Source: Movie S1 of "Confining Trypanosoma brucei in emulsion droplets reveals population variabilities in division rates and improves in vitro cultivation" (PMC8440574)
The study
The authors enclose bloodstream-form Trypanosoma brucei brucei (strain 427 90-13) in water-in-oil droplets of 0.2, 0.5 or 2 nL, keep them at 37 °C in a sealed chamber, and follow individual drops over time.

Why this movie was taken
It is part of a series filming each drop size at the start of incubation, 24 h and 48 h. This one should be 0.2 nL drops at the start (t = 0). The suspension was diluted to an average of 0.175 cells per drop. Single transmitted-light greyscale view through a x10 objective; no fluorescent marker. The round outlines are culture-medium drops in fluorinated oil, held as a monolayer in a chamber 60 µm deep; cells are the small dark objects inside some drops. The authors scored a cell as dead if it did not move for 2-3 min. Frame interval and scale bar are not given.

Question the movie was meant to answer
Which drops contain trypanosomes, how many does each hold, and does each cell move or not?

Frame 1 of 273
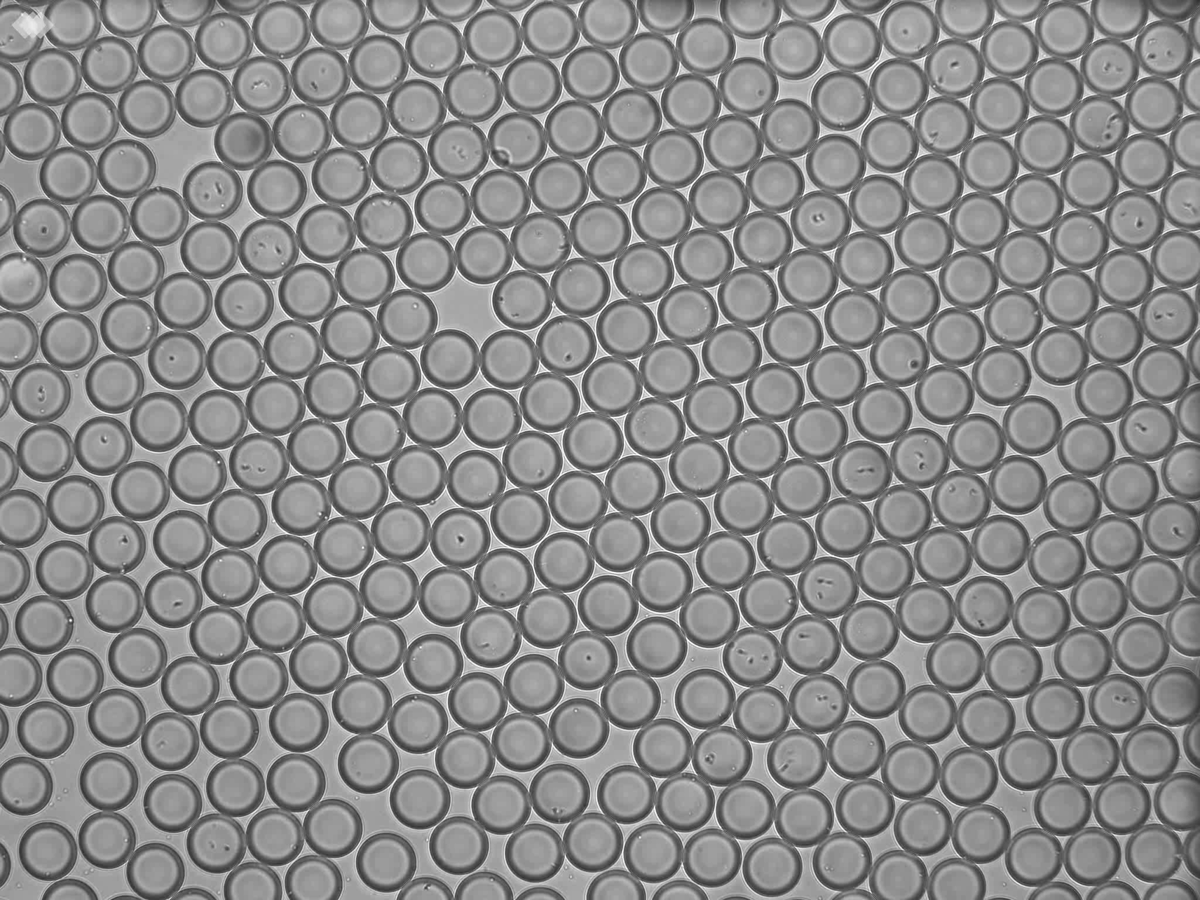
Each drop is a separate tiny culture: about 0.2 nL of medium walled off by fluorinated oil, so any trypanosome inside keeps its own nutrients, waste and offspring. Bloodstream-form *T. brucei* is a slender cell, roughly 20 µm long, driven by one flagellum attached along its body. In other work, waves running from flagellar tip to base twist the cell and pull it forward tip-first. Bloodstream forms make their ATP almost entirely by glycolysis, so continued beating is a practical sign that a cell is still energised. The movie will test which drops are occupied, by how many cells, and whether each cell moves.

Most of the roughly 330 drops look empty, as sparse loading predicts: at 0.175 cells per drop, random partitioning leaves about 84% empty and 15% with one cell. The occupied minority hold short, dark, often bent or paired bodies, probably trypanosomes. Many hold two to four, more than random loading explains. Division during incubation is the likeliest cause, so this is probably not the start. In one companion movie of the same drops, most occupied drops hold a single moving cell; in another, almost nothing moves. This recording fits best between them, probably at 24 h, although the file order suggests t = 0. One undulating cell can still look like several pieces, and compact bodies could be coiled cells, dead cells or debris. This frame alone cannot establish motility.

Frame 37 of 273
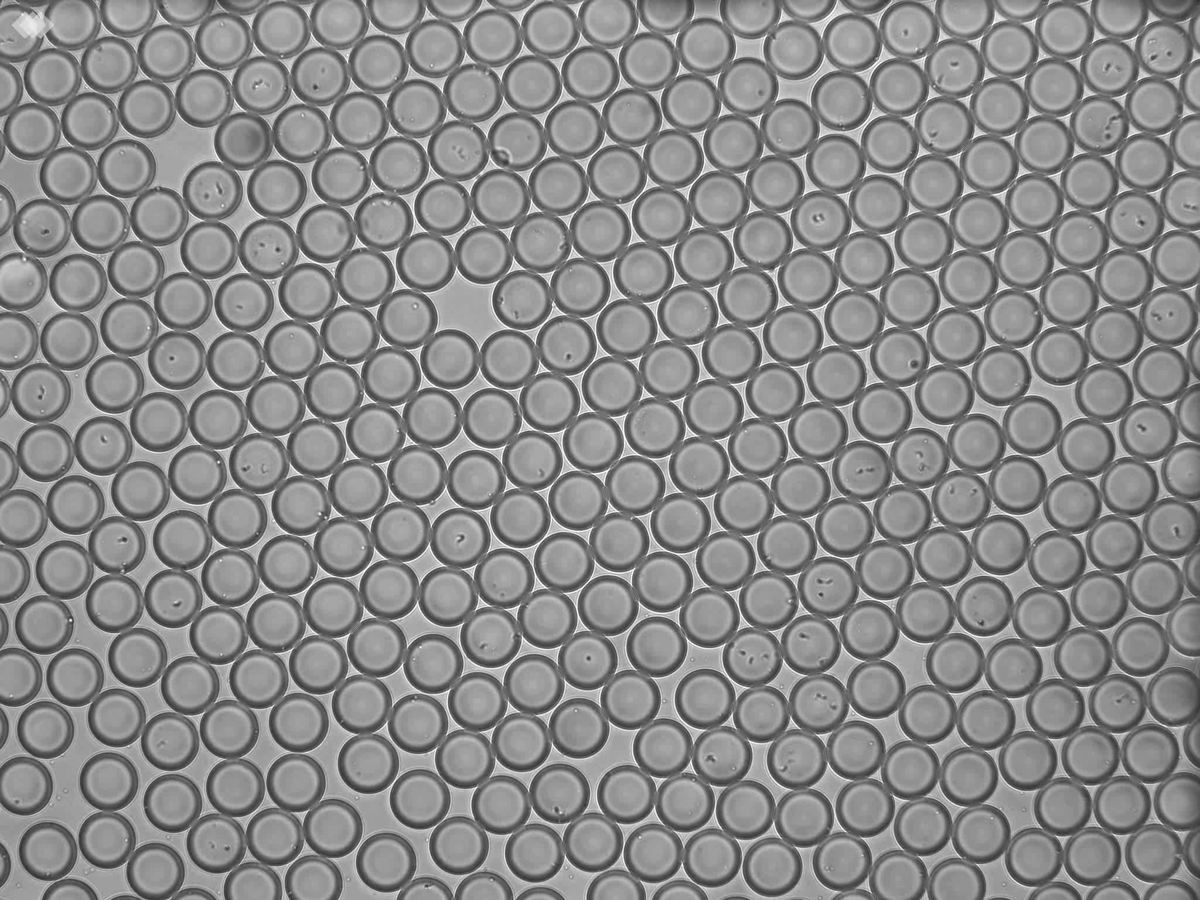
Many of the loaded trypanosomes are alive and beating, but they writhe more than they travel. The drops stay in place while the bodies inside them bend, turn and shift by about a body length or less, so drift of the emulsion cannot explain the change. The multi-cell drops on the right keep rearranging their bodies. Two compact dark bodies, one in a left-edge drop and one near mid-field, now appear elongated and bent. At least these two were probably coiled or end-on cells rather than debris, which narrows the earlier uncertainty.

Each cell's flagellum is probably driving the bending. In other work, bloodstream forms in thin medium tumble often and make little net progress, which would fit this behaviour; contact with the drop wall may also limit them. A round, dark body in one right-hand drop has kept its shape and place, so it may be debris or a dead cell, though with no known frame interval it cannot be scored. No division is visible.

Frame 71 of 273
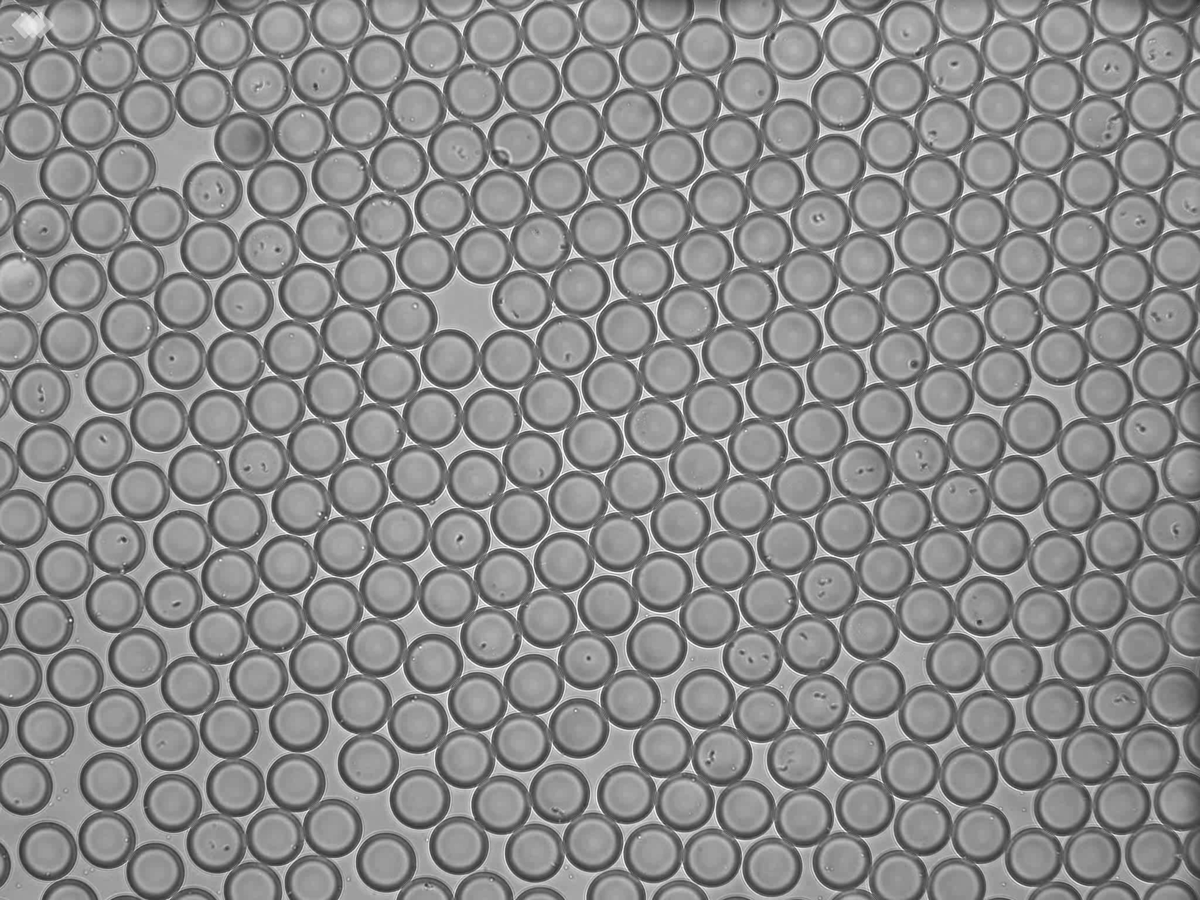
The trypanosomes keep beating without getting anywhere. Bodies in the multi-cell drops bend and turn, yet each stays in roughly the same part of its drop. The mid-field cell that had stretched out is compact again, while the left-edge cell remains curved and extended. A reversible shape like this fits a living cell flexing or tilting relative to the focal plane, rather than one rounding up to die.

In the drop with three or four bodies, the pieces stay apart and change angle separately across roughly 30 µm, if the drop size is right. That is more than one slender cell should span, so the drop probably holds at least two trypanosomes. Closely paired marks elsewhere could still be one bent cell.

The round body noted earlier is unchanged, and so is a small central dot in a lower mid-field drop. Two upper drops also hold a pair and a cluster of bodies that never stir. In a companion movie of the same drops, the dot's drop and both of these contain moving cells, so they probably hold trypanosomes that have stopped or died. The round body looks the same there and is probably debris. No drop clearly gains a cell, so there is no sign of division.

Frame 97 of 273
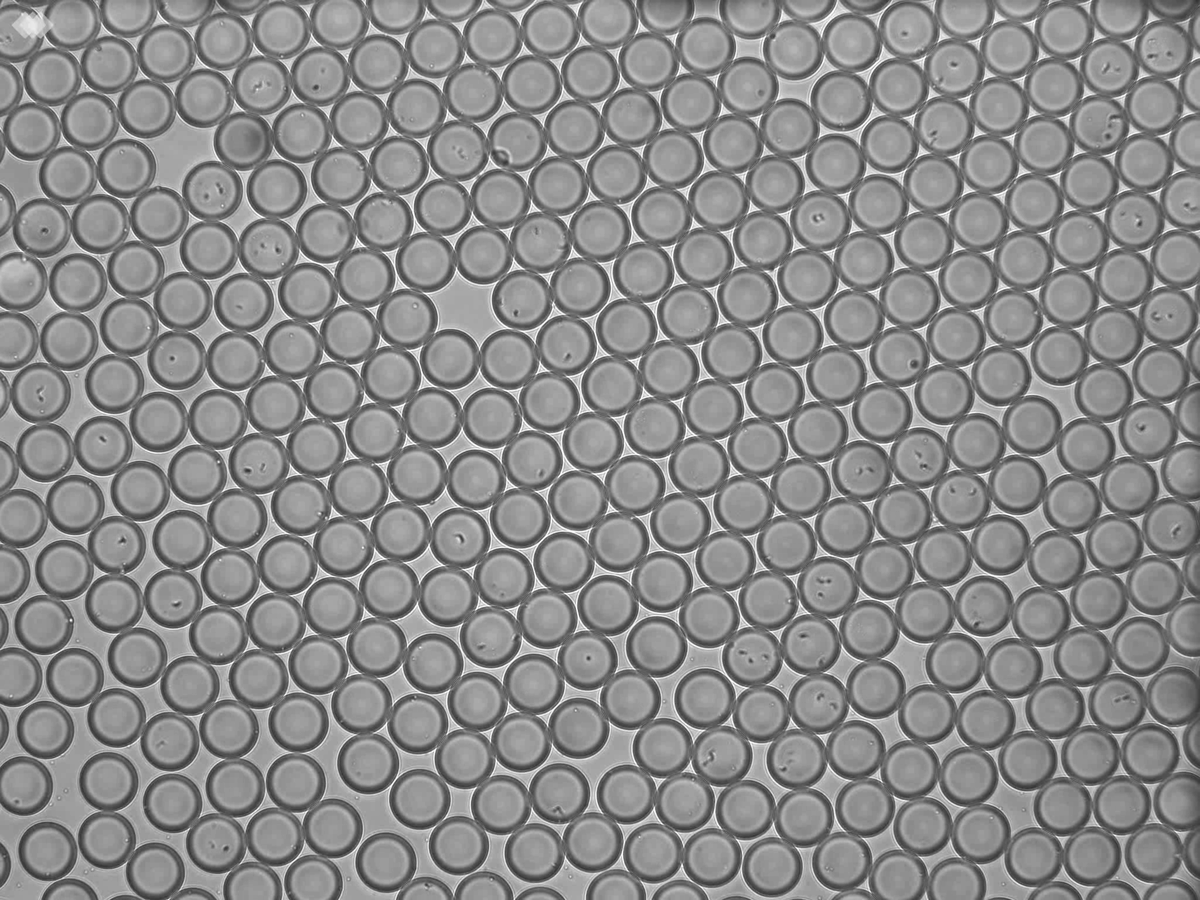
The trypanosomes hold a steady state: they keep bending and turning in place, with no visible loss of activity. In the multi-cell drops on the right, bodies change angle and spacing back and forth without a lasting direction, and the left-edge cell has folded from a long curve into a tighter bend. Flagellar beating is probably still powered by glycolysis, but its thrust goes into flexing and tumbling rather than travel.

Several paired bodies stay close while reorienting. They could be separate cells, parts of one bent cell, or sisters not yet fully apart; in other work, bloodstream-form daughters can stay joined near their posterior ends late in division. None visibly separates here.

The round body on the right and the lower central dot still have not changed, which makes debris or immotile cells more likely, though the elapsed time is unknown. No empty drop clearly gains a cell, consistent with the oil keeping each culture isolated.

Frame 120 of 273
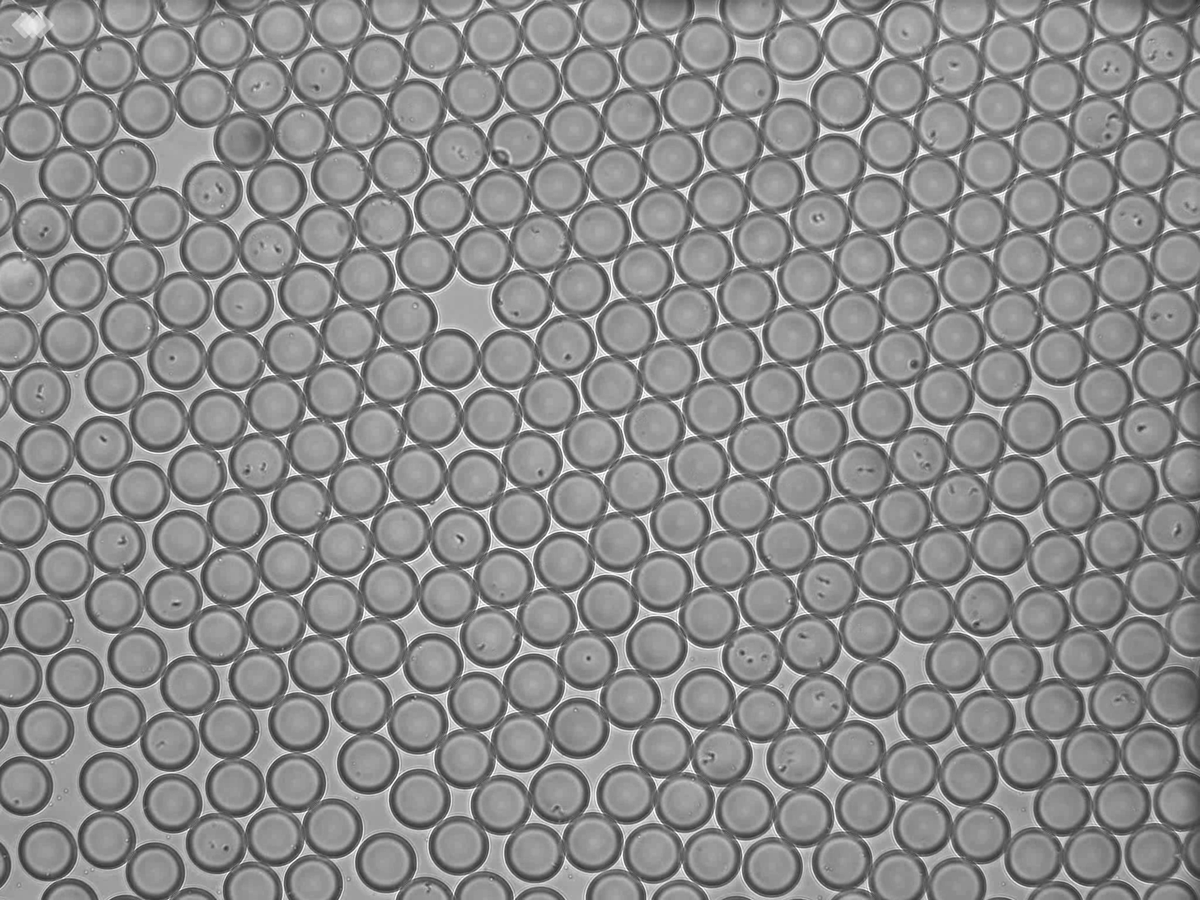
The trypanosomes are still bending and reorienting within their drops, with no net swimming and no visible loss of vigour. One lone cell left of mid-field swings from a comma to a nearly level streak, and another shortens from a slanted rod to a compact dot while staying in place. The dot is more likely a cell tipped toward end-on than one rounding up to die, since other cells here have reversed similar changes; a slight loss of focus across the whole field may also make it look more compact. A small-looking cell can therefore be alive, and a single frame is a poor guide to viability.

In the multi-cell drops, bodies turn independently but the groups stay together. In an upper-left drop, an arched body straightens and now shows as two marks, probably the two ends of one long cell or a joined pair, with no sign of separation.

The round body and the central dot remain still. With no frame rate, this interval may be only seconds, so neither can be scored as dead, and the lack of travel may partly reflect brief sampling.

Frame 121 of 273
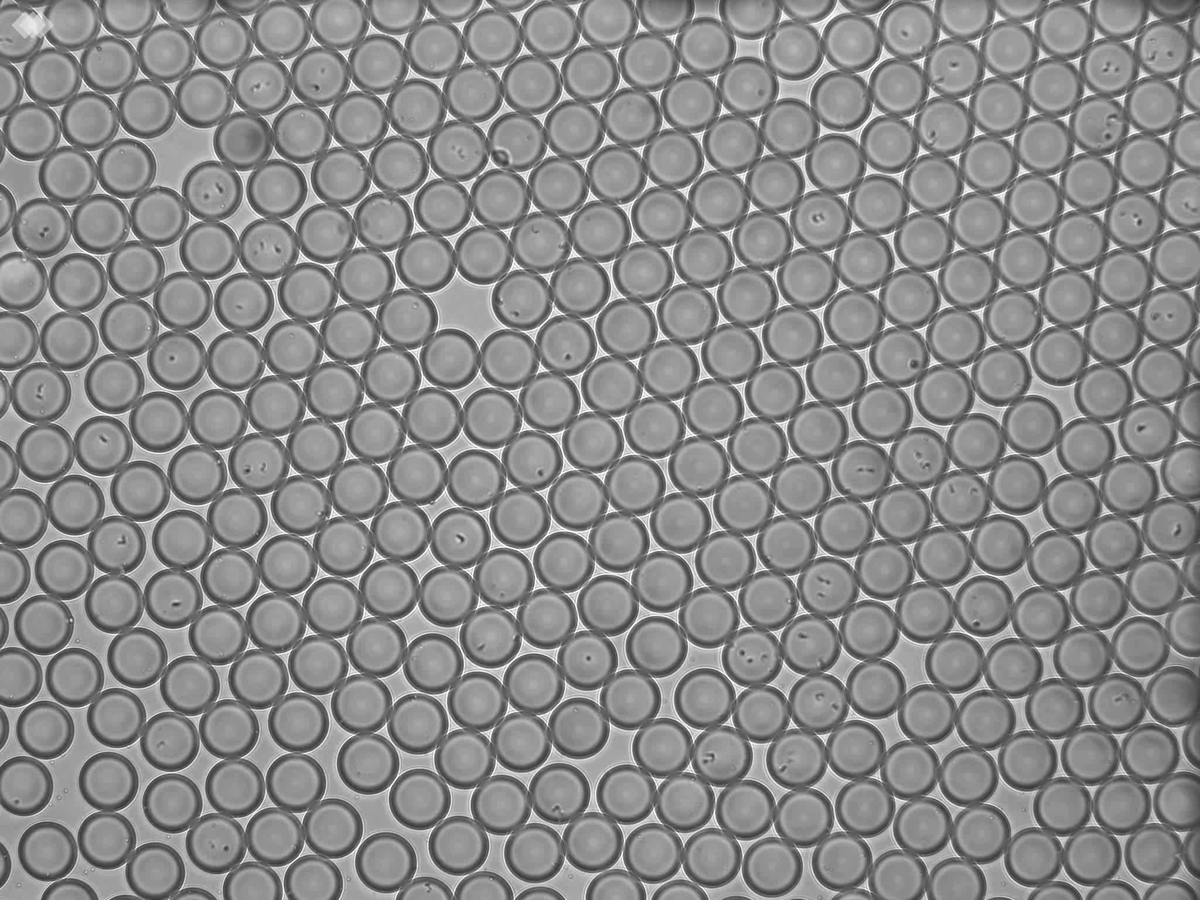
The trypanosomes barely change over this single frame step: each cell keeps its place in its drop and nearly the same posture, with at most slight flexing. The curved left-edge cell, the paired bodies and the groups in the multi-cell drops can all be matched one to one, and no drop gains or loses a cell.

This continuity suggests that the larger bends and turns noted earlier built up over many frames, as whole cells slowly flexed and rotated. In other work, the flagellum of bloodstream forms beats many times a second, far faster than the body reorients. This movie does not resolve the beat, so the flagellum's role remains inferred.

Near-stillness between neighbouring frames therefore says nothing about death. The unchanged round body and central dot gain no further weight as immotile cells or debris from this step.

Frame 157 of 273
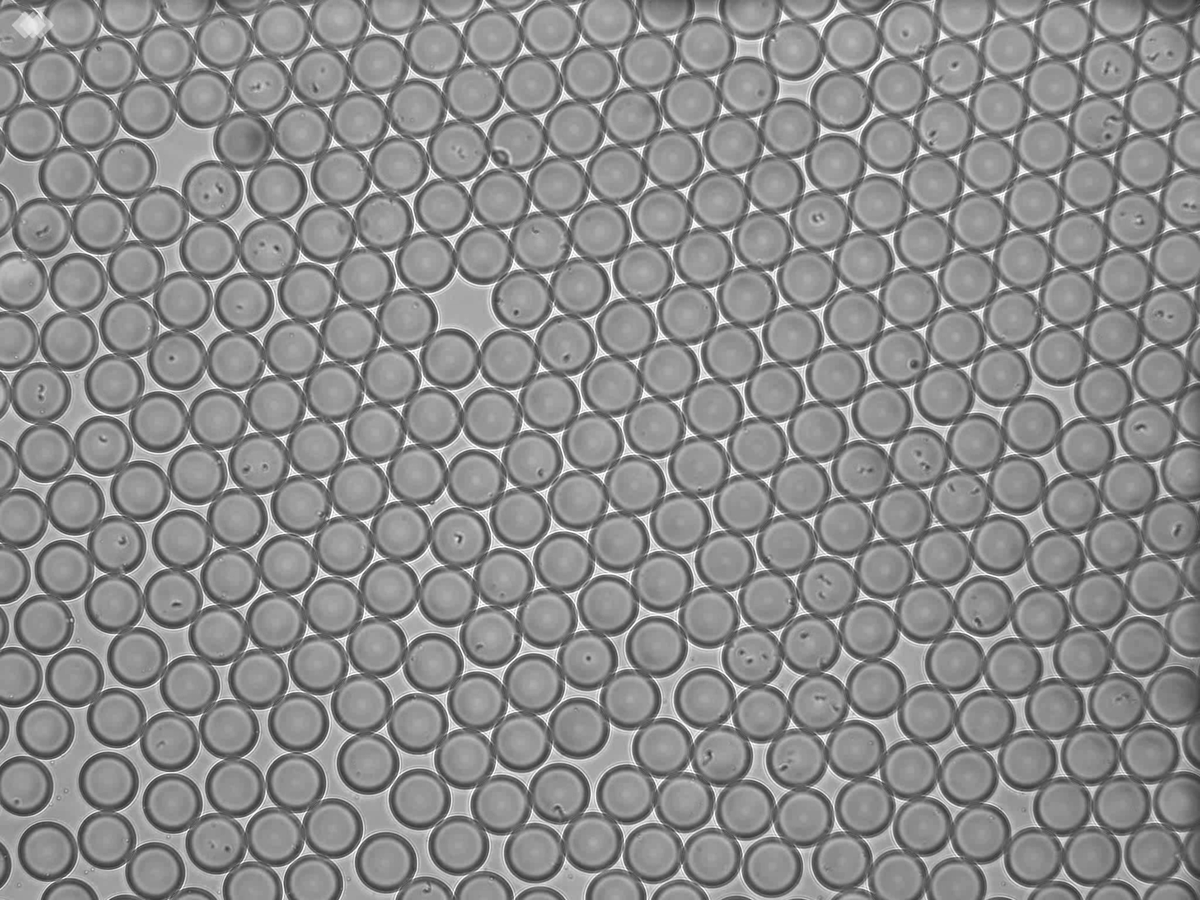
The trypanosomes are still flexing vigorously in place, and individual cells reverse their posture within this interval. The lone mid-field cell goes from a comma to a flatter bend, opens into an upright S, then folds back into a compact hook without leaving the middle of its drop. Large changes appear within about six frames, which refines the earlier suggestion that they build up over many. Active bending by the attached flagellum, with some rolling of the whole cell, probably explains this better than passive drift, since the drop itself stays put.

Other cells change too: the paired marks in an upper-left drop become one longer streak, and a slanted cell near the right edge curves into an arc. The streak suggests those marks may have been parts of one bent cell, so counting dark marks can overstate occupancy.

The round body and the lower central dot hold their shape while neighbours move, modestly strengthening the case for debris or immotile cells. No drop shows clear division.

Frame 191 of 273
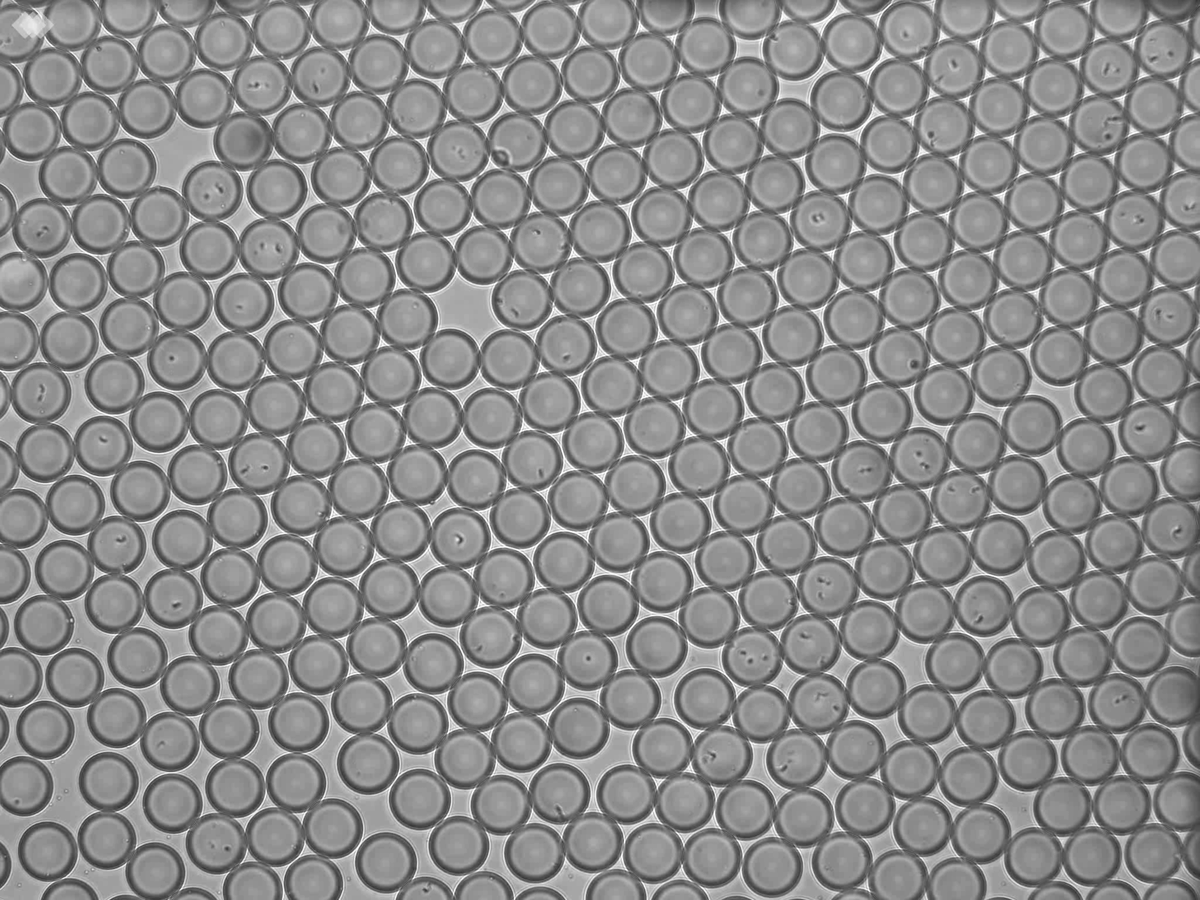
The trypanosomes keep flexing and tilting in place, and this interval gives a clear case of a compact body opening into an elongated cell. In a drop near mid-field, a tightly hooked body beside the wall becomes an upright rod by about frame 181 without leaving its part of the drop, while a cell in a drop farther up stays a compact oval. This supports the earlier view that compact bodies can be live cells folded or seen nearly end-on. In a drop above them, faint marks become darker and more sharply bent, probably as a cell turns into the focal plane.

In the left-edge drop, the single streak resolves from about frame 161 into a dark dot and a curved body, which stay less than a body length apart. They may be two ends of one long cell, or sisters still joined: in other work, bloodstream-form daughters stay joined near their posterior ends by a broad bridge before separating (PMC4159584). No separation is seen.

Some cells stay beside the drop wall, perhaps pressed there by flagellar thrust, though settling or brief sampling could also keep them there. The lone mid-field cell only tightens and relaxes its hook, so a quiet spell is not evidence of decline. The round body and the lower central dot remain unchanged.

